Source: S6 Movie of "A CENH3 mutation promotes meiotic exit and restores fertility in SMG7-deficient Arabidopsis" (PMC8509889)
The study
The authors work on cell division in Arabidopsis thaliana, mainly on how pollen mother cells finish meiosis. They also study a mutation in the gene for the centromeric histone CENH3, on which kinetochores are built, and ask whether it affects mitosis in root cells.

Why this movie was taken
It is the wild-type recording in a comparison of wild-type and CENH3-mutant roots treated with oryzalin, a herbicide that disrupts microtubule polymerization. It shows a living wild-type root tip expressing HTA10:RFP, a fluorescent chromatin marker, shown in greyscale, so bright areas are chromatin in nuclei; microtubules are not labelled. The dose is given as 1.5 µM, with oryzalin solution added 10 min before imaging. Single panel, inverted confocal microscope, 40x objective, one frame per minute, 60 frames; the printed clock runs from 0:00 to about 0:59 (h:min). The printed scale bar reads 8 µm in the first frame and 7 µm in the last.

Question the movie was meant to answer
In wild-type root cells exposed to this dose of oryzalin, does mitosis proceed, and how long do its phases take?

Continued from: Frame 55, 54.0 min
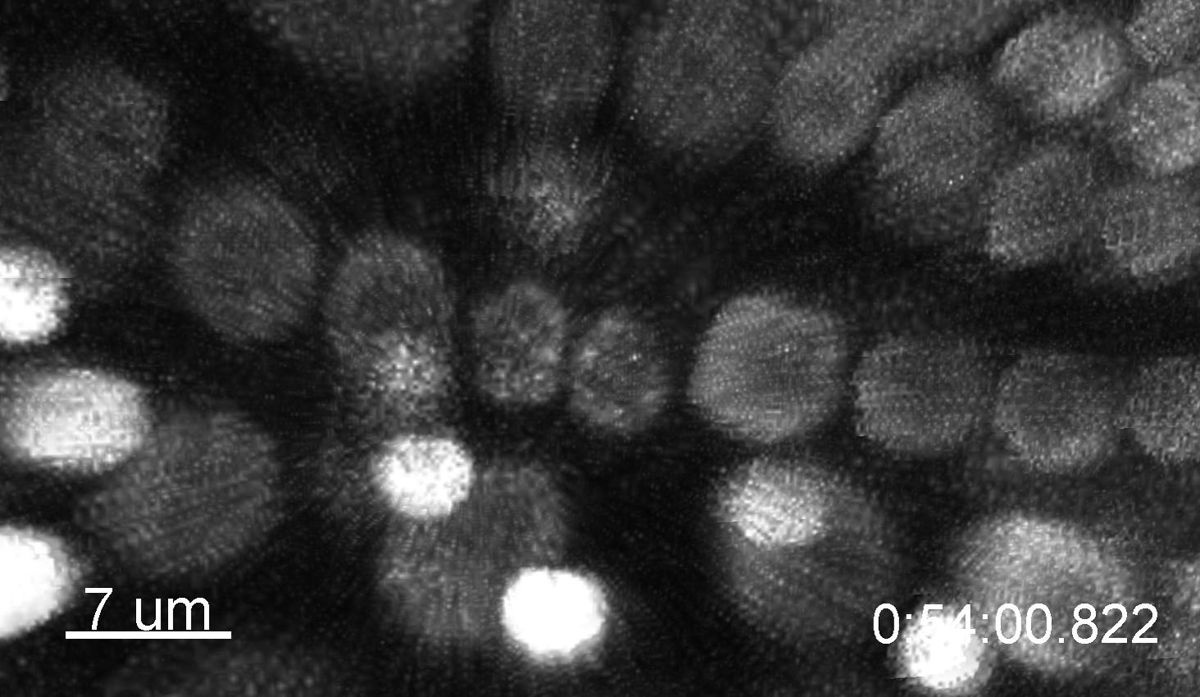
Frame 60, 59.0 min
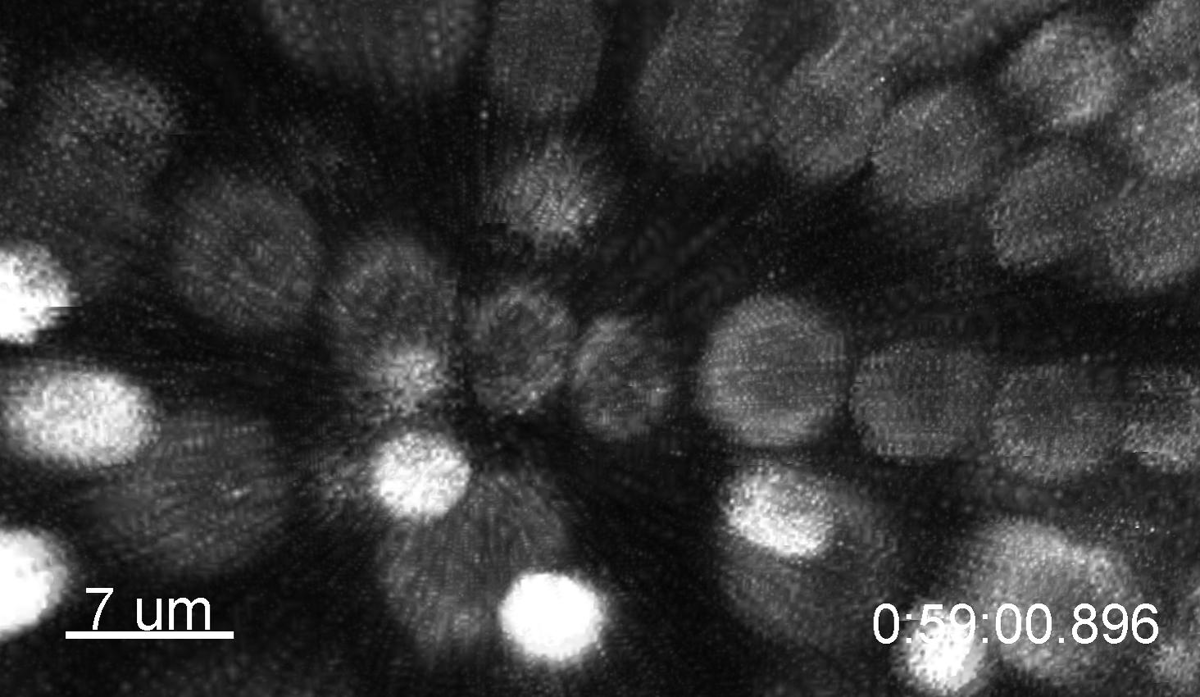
The two daughter nuclei continue rebuilding interphase organization. The left-hand daughter swells slightly, and from about 56 min its chromatin forms a clearer rim around a dim middle, which supports a re-forming nucleolus in both daughters now, not just the right-hand one. Both remain smaller than their neighbours, about 39 to 40 min after probable envelope breakdown. Their centres stay about 4 µm apart and their edges now almost touch without fusing, which fits a cell plate, or other anchoring, between them. Neither forms extra micronuclei in view, so no chromosome was visibly left out.

By about 69 min of treatment, then, this dose has permitted one full nuclear division: about 5 to 6 min from envelope breakdown to plate, 13 to 15 min to anaphase onset, and another 4 to 5 min to early telophase. In the untreated wild-type recording of the same study, two cells go from probable envelope breakdown to anaphase in about 9 to 12 min, so the treated cell is probably a few minutes slower, but so few cells cannot establish a delay. Cytokinesis remains unproven, and no second cell enters mitosis.

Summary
Root-tip cells build a bipolar spindle that aligns replicated chromosomes and separates sister chromatids; oryzalin challenges this by blocking tubulin polymerization. HTA10:RFP reports only the chromatin, and one cell in the central row completes nuclear division. Until about 16 min on the clock its nucleus stays round and mottled, with a gradually clearer rim but no coarser grain than several neighbours, so when prophase began is uncertain. Chromatin coarsens at 17 to 18 min and forms strands at 19 min, and the nuclear boundary disappears between 19 and 20 min, probably marking envelope breakdown. Chromosomes form a plate by 25 min, but one chromosome or small group swings away from it between 24 and 26 min, returns, and joins only between 29 and 31 min. Sister sets separate between 33 and 34 min, are about 4.3 µm apart by 36 min and 4.6 µm by 38 min, and have begun to decondense by then. The daughter nuclei draw back to about 4 µm by 41 min, swell until their edges nearly touch, and regain a chromatin rim around a dim centre by 59 min, probably around re-forming nucleoli. The other cells in view remain in interphase. Nuclei dim across the whole field, probably through photobleaching, with movement through the imaged depth adding to the larger changes.

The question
The movie answers this partly. Mitosis clearly proceeds in one wild-type cell about 28 to 48 min after imaging preparations are counted as the 10 min of prior treatment plus the clock time at which chromatin coarsens, with telophase continuing past that: 19 to 20 min on the clock shows probable envelope breakdown, 25 to 33 min the plate, 34 to 36 min anaphase, and 38 to 46 min telophase. Envelope breakdown to plate takes about 5 to 6 min, plate to anaphase onset 8 to 9 min, and anaphase onset to early telophase 4 to 5 min. Prophase has no clear start and telophase no sharp end, so neither has a reliable duration. In the study's untreated wild-type recording, two cells take about 9 to 12 min from probable envelope breakdown to anaphase, against 13 to 15 min here. That suggests at most a modest slowing, but the cells are too few and differ in size. In the oryzalin-treated CENH3-mutant recording, a cell forms a plate within about 8 min of the start, still holds its chromosomes in one mass around 24 min, and shows no clean separation into two equal sets by 59 min; the treated wild-type cell copes far better. Cytokinesis is unproven.

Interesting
1. One chromosome, or small group, swings toward one pole, aligns late, and anaphase follows within about 2 to 5 min. The spindle checkpoint may have waited for it; plant BUBR1, BUB3.1 and MAD2 gather on unattached kinetochores when microtubules are disrupted (PMC2728542). A late chromosome is not itself a sign of the drug, because an untreated wild-type cell in the same study also has one. That one, however, joins about 6 min after envelope breakdown, compared with about 10 to 12 min here. Imaging a tagged checkpoint protein such as MAD2 or BUBR1, with tubulin, in treated and untreated roots would test whether oryzalin prolongs capture.

2. The daughter nuclei approach from about 4.6 µm at 38 min to slightly under 4 µm at 46 min, then hold near 4 µm. I am fairly sure of the movement, which is small, but unsure of the mechanism. Daughters stay far apart in one larger untreated wild-type cell, yet also close up in an untreated CENH3-mutant cell, so cell size or tissue may matter more than a phragmoplast weakened by oryzalin. Labelling microtubules, the plate (KNOLLE) and plasma membrane in matched cell types would distinguish these.

3. The daughters remain clearly narrower than neighbouring nuclei about 25 min after anaphase onset, although their chromatin has relaxed. Nuclear growth may lag decondensation. The daughters in the untreated wild-type recording are also still small, so this need not be a drug effect. Confidence is moderate, because projected images can misjudge size; three-dimensional volume tracking with an envelope marker, over several hours without drug, would test it.

